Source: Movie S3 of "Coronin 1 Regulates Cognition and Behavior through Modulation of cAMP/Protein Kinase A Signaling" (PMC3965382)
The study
The authors study the protein coronin 1 in mouse brain and in cultured cells, and test whether it has a part in cyclic AMP (cAMP) signalling. Mel JuSo cells, a line that normally lacks coronin 1, are compared with and without introduced coronin 1.

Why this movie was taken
It is part of a test of whether the actin cytoskeleton matters for the cAMP response. A live Mel JuSo cell expressing coronin 1 was treated with latrunculin B, an actin-depolymerising drug (4 µM, 30 min; spelled "LartB" in the label), before stimulation with isoproterenol, a beta-adrenergic agonist (5 µM, added at 25 s). The cell carries ICUE3, an Epac1-based FRET sensor: cAMP binding lowers FRET and raises the CFP/YFP ratio. Colours show this ratio pixel by pixel, on the printed scale from 0 (bottom) to 3 (top, white). Single panel, 63× oil objective. The printed clock runs from 0 to about 5 min 10 s, about 1 s per distinct frame. Scale bar 50 µm.

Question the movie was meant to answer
Does the CFP/YFP ratio change after isoproterenol in a latrunculin B-treated, coronin 1-expressing cell, and if so, when and where in the cell?

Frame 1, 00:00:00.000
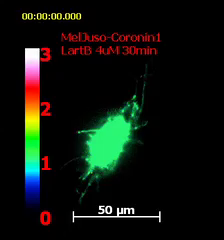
The system is a single Mel JuSo melanoma cell carrying the beta-adrenergic cAMP pathway. Normally, isoproterenol binds beta-adrenergic receptors at the plasma membrane, Gs is activated and stimulates adenylyl cyclase, and cAMP is made beneath the membrane, then diffuses inward while phosphodiesterases degrade it. ICUE3 reports the balance: cAMP binding to its Epac1 domain opens the sensor, lowers FRET and raises CFP/YFP. This cell also expresses coronin 1, a protein the line normally lacks and which is known from other work to bind F-actin. Latrunculin B sequesters actin monomers, so the experiment asks whether a cAMP response in the presence of coronin 1 needs an intact actin cytoskeleton.

The cell is now at rest, 25 s before agonist. The sensor reads almost exactly 1.0 across the whole body with no visible noise, which suggests that CFP and YFP are both clipped at the same maximum there. The body therefore cannot report how low or even basal cAMP is; the dimmer, unclipped margin, also near 1.0, is the better baseline. The body is compact, about 33 µm long, with a ragged margin and thin, beaded processes. These are probably retraction fibres left as the drug weakened the actin cortex and the edge withdrew, but no pre-drug frame confirms this.

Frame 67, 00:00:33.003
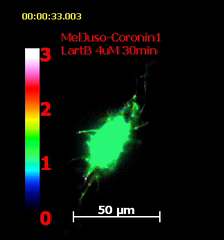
The cell is probably already making cAMP, 8 s after isoproterenol, and its thin margin shows this first. Averaged around the edge, ICUE3 holds steady near 1.05 until agonist, starts to rise within about 2 to 3 s of it and is near 1.17 by 33 s. This fits fast coupling of receptor to Gs and adenylyl cyclase, with cAMP filling thin, membrane-rich regions early. Dim signal makes single points at the margin unreliable, with low readings among the high ones, but every side of the cell is drifting upward, which random noise or a one-way shift would not produce.

The cell body still reads 1.0 with no noise, exactly as before agonist. That is better explained by clipped CFP and YFP signals than by absent cAMP, because YFP must first fall below its maximum before the ratio there can move. The apparent order, margin before body, may therefore reflect signal level rather than inward spread. The body keeps its outline, with no further collapse.

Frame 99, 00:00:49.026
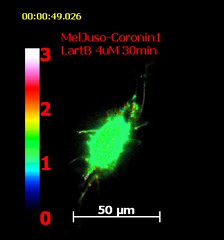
The coronin 1-expressing cell is accumulating cAMP despite latrunculin B, and the response now shows in the cell body as well as at the margin. The body's first sustained change is a faint graininess at about 41 to 44 s, 16 to 19 s after isoproterenol. It strengthens until, by 49 s, the interior averages about 1.1, with scattered points of 1.2 or more, while the margin has climbed further to about 1.3. This steady build-up fits adenylyl cyclase output outpacing phosphodiesterases and cAMP opening more ICUE3.

Within the body the rise shows first in the centre, while much of the surrounding cytoplasm stays at its fixed value near 1.0. This need not mean that cAMP is made centrally, since Gs-coupled receptors act at the plasma membrane and the margin began rising within seconds of agonist. The centre's later onset probably marks when its YFP signal dropped out of clipping, not when cAMP arrived. The outline holds, so shape change does not explain the rise.

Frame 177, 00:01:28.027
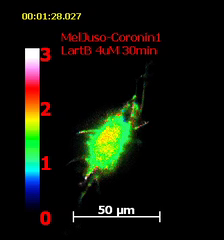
The cell is now mounting a clear cAMP response despite latrunculin B. Net synthesis still exceeds phosphodiesterase breakdown: ICUE3 in the central body climbs from about 1.1 to 1.5-1.6, reached 63 s after isoproterenol, with no plateau yet. The rise is patchy at first, strongest in the upper central body by 56 s, then extends through the lower centre and nearly merges by 88 s. The thin margin rises alongside it, averaging about 1.5.

The cytoplasm between these two zones reads only 1.1 to 1.2, and one flank hardly leaves 1.0. A cAMP-poor band between a responding edge and a responding centre is unlikely, because cAMP made at the membrane would have to cross it. Signals still clipped in both channels explain the band better. The centre may be the nuclear region, with less sensor and so clipping lifted sooner; related Epac FRET sensors are mainly cytosolic with only some signal in the nucleus (PMC3084777). No marker confirms this here. Whether coronin 1 drives this response needs the comparison cells.

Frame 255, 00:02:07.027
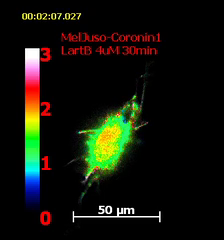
The cell is still accumulating cAMP, but the rise is slowing towards a plateau, so synthesis and phosphodiesterase breakdown are probably nearing balance. By 102 s after isoproterenol, ICUE3 in the central body reads about 1.6 to 1.7, only about 0.1 higher over 39 s, whereas the preceding 39 s added four to five times as much. The upper centre still reads about 0.1 above the lower centre, and the two rise in parallel. The margin slows too, at about 1.55. PKA-activated phosphodiesterases and receptor desensitisation commonly slow such responses, but ICUE3 nearing saturation would look the same.

The responding zone fills out by about a fifth, mostly before 1:55, into a well-bounded oval of roughly 13 by 23 µm. That fits the suggested nuclear region, with the surrounding cytoplasm at about 1.1 to 1.2 probably still masked by clipping rather than cAMP-poor. The body outline holds, while a fine thread at one pointed corner shortens and merges with the corner, so loose processes go on retracting as the response is sustained.

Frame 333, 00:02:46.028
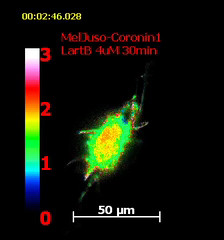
The cell is holding its raised cAMP close to a plateau, with production only slightly ahead of breakdown. By 141 s after isoproterenol, ICUE3 in the central oval reads about 1.65 to 1.75, a further gain of 0.04 to 0.05, roughly half that of the preceding interval. No decline is visible in the oval or the margin average, so neither receptor desensitisation nor phosphodiesterase feedback has yet brought net cAMP down, although a nearly saturated sensor could hide modest changes.

The oval's upper part remains about 0.1 higher than its lower part. Such a lasting difference probably reflects sensor signal or clipping, because freely diffusing cAMP should even out over this distance. The surrounding cytoplasm remains near 1.1 to 1.2. One small patch beside an unlabelled gap at the cell's edge falls to about 0.75 while nearby margin reads high; such local opposite changes suggest slight movement or CFP/YFP offset, not local loss of cAMP.

The body outline holds, but the thin process on one flank, already slightly curled at its tip, opens into a clearer hook, perhaps because it is losing tension or attachment.

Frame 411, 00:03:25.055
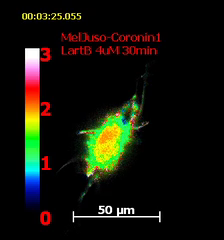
The cell is sustaining its cAMP response three minutes after isoproterenol, with synthesis matching or very slightly exceeding phosphodiesterase breakdown. In the upper part of the central oval, the highest ICUE3 readings, near 1.8 to 1.9, gradually merge into a more continuous patch, but the average gain is only about 0.02, to 1.76. The lower part stays near 1.67 and the surrounding cytoplasm near 1.1 to 1.3. With no decline, any receptor desensitisation or phosphodiesterase feedback has not outweighed production, though slow photobleaching of YFP could also produce such a small upward creep.

The margin is less static. One thin process comes to reach about 5 µm farther from the body, mostly in small outward steps, while the neighbouring pointed corner draws back about 2 µm and blunts. The corner probably retracts because drug-weakened actin no longer holds it out. The process had been faintly visible almost this far out before agonist, so a loose fibre swinging back into focus is the likeliest reading. A drawn-out membrane tether or a microtubule-supported extension is possible; actin-driven growth is unlikely under latrunculin.

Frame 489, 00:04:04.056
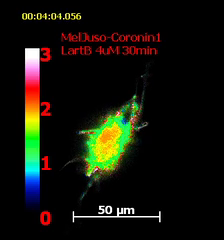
The cell is holding its cAMP plateau 219 s after isoproterenol, so receptor, Gs and cyclase output still keeps pace with phosphodiesterase breakdown although latrunculin remains a challenge to the actin cytoskeleton. ICUE3 averages about 1.77 in the upper central oval and 1.69 in the lower part, with the surrounding cytoplasm at about 1.1 to 1.3. The creep of the last interval continues at less than 0.02, and there is no decline. Either cAMP is nearly steady or the sensor is close to saturation; the ratio cannot separate the two.

The body outline holds while its thin processes keep shifting. The hooked one curls further until its tip closes into a small loop, which could follow lost tension or attachment. The curved process on the opposite flank reaches its farthest point about 10 s into the interval, then shortens by 3 to 4 µm over the next half minute, probably by slack recoil or by drifting out of focus. Neither movement is accompanied by a change in the central cAMP signal.

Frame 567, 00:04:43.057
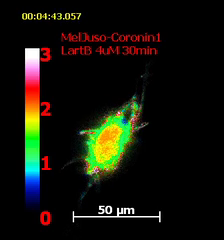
The cell is still holding its cAMP near the plateau 258 s after isoproterenol, so production continues to match phosphodiesterase breakdown despite latrunculin. In the central oval, ICUE3 averages 1.79 in the upper part, where readings of 1.8 to 1.9 are a little more even, and 1.71 in the lower part. The gain is under 0.02, small enough for residual accumulation, a nearly saturated sensor or slow YFP bleaching to explain it. With no decline, desensitisation has not visibly ended the response.

The oval's outline becomes smoother and more complete with almost no spread into the surrounding cytoplasm, which remains near 1.1 to 1.3. A fixed, rounded border suits the suggested nuclear region better than a spreading cAMP front, though sensor thickness or clipping could also set it.

The body keeps its shape. The looped process narrows to a flatter loop, probably as a slack fibre shifts or turns in the focal plane, so its earlier curling was not steady, one-way retraction.

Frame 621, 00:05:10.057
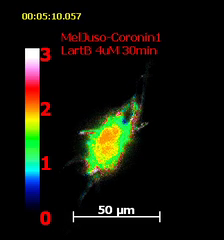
The cell ends the recording with cAMP still raised, 285 s after isoproterenol, and production balanced against breakdown. ICUE3 in the central oval is flat to within 0.01, at about 1.79 in the upper part and 1.71 in the lower part, where scattered higher readings become only slightly more frequent. The small upper-lower difference fits one shared cAMP pool read unevenly better than two separate pools. The surrounding cytoplasm stays near 1.1 to 1.3, probably still masked by clipping, and the body and most processes hold their shape.

Overall, the margin of this latrunculin-treated cell responded within seconds of isoproterenol; its centre became readable at 16 to 19 s, made about three-quarters of its rise by 65 s and never visibly declined. An intact actin cytoskeleton therefore seems dispensable for a response, although actin loss is not shown here, and coronin 1's contribution needs the comparison cells.

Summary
Isoproterenol activates beta-adrenergic receptors, and Gs then drives adenylyl cyclase to make cAMP, which phosphodiesterases break down. ICUE3 reports the resulting cAMP through a rising CFP/YFP ratio. In this coronin 1-expressing, latrunculin-treated cell, the body read a noise-free 1.0 before agonist and at 33 s, the mark of two clipped channels. The dimmer, unclipped margin began to rise within about 2 to 3 s of isoproterenol, on all sides by about 8 s, and averaged 1.3 by 49 s and 1.5 by 1:28. The central rise became visible at about 41-44 s, 16-19 s after isoproterenol, and net cAMP production carried the central oval to 1.5-1.6 by 1:28. The rise slowed to 1.6-1.7 by 2:07, then crept to 1.7-1.8 without declining through 5:10. Production and breakdown were therefore probably near balance, unless the sensor was saturating. The cytoplasm between oval and margin read only 1.1-1.3, probably because it stayed clipped. The body kept its overall outline, so gross shape change does not explain the rise, while thin processes hooked, looped and shifted.

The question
Yes, the ratio rises after isoproterenol. The response starts within seconds, as the margin shows between 0:25 and 0:33; the centre's later onset at 0:41-0:44 is probably a clipping delay. The 1:28 frame shows most of the increase, and 2:46 to 5:10 the sustained plateau. Where is answered only partly: the largest well-measured change is in the central oval, the margin rises on every side, and clipping hides the cytoplasm between. The paper's companion movies supply the missing comparisons. The latrunculin-treated cell without coronin 1 shows only a small central rise, to about 1.2, and its bright margin hardly changes. The coronin 1 cell with intact actin rises throughout to about 1.8, starting at once and half complete 11 s after agonist, and the untreated cell without coronin 1 reaches about 1.3 to 1.4. In these four cells the large response goes with coronin 1, not with intact actin. This is one cell per condition, and actin loss is not shown. The rise here is slower than in the untreated coronin 1 cell, but clipping and cell-to-cell variation prevent blaming the drug. Other work also describes coronins acting independently of F-actin (PMC7073074).

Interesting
First, the responding zone has a nearly fixed, oval border. It could be the nucleus, where related Epac sensors are sparse (PMC3084777), or simply the area where clipping lifts first. I have low confidence in separate cAMP pools, since the untreated coronin 1 cell responds across its whole body. A nuclear dye, lower exposure and nucleus- or membrane-targeted sensors would test this.

Second, cAMP shows no visible decline over 285 s. Receptor desensitisation or phosphodiesterase feedback may be weak here, or sensor saturation may hide a fall; the untreated coronin 1 cell levels off near the same ratio, about 1.8, which fits a shared ceiling. Bleaching probably adds little, because the latrunculin-treated control shows no comparable steady climb. I am confident of the sustained ratio, not of its cause. Washout or a beta-blocker, then forskolin plus IBMX to find the sensor's maximum, would help, with an unstimulated cell as a bleaching control.

Third, thin processes keep moving despite latrunculin: one hooks and loops, another reaches about 5 µm farther and then shortens, and a pointed corner draws in. Slack membrane tethers or microtubule-supported extensions are possible. The movement is fairly clear, but true lengthening is doubtful because the process was faintly visible nearly as far out at the start. Z-stacks with membrane, actin and microtubule markers, and nocodazole, would distinguish these.

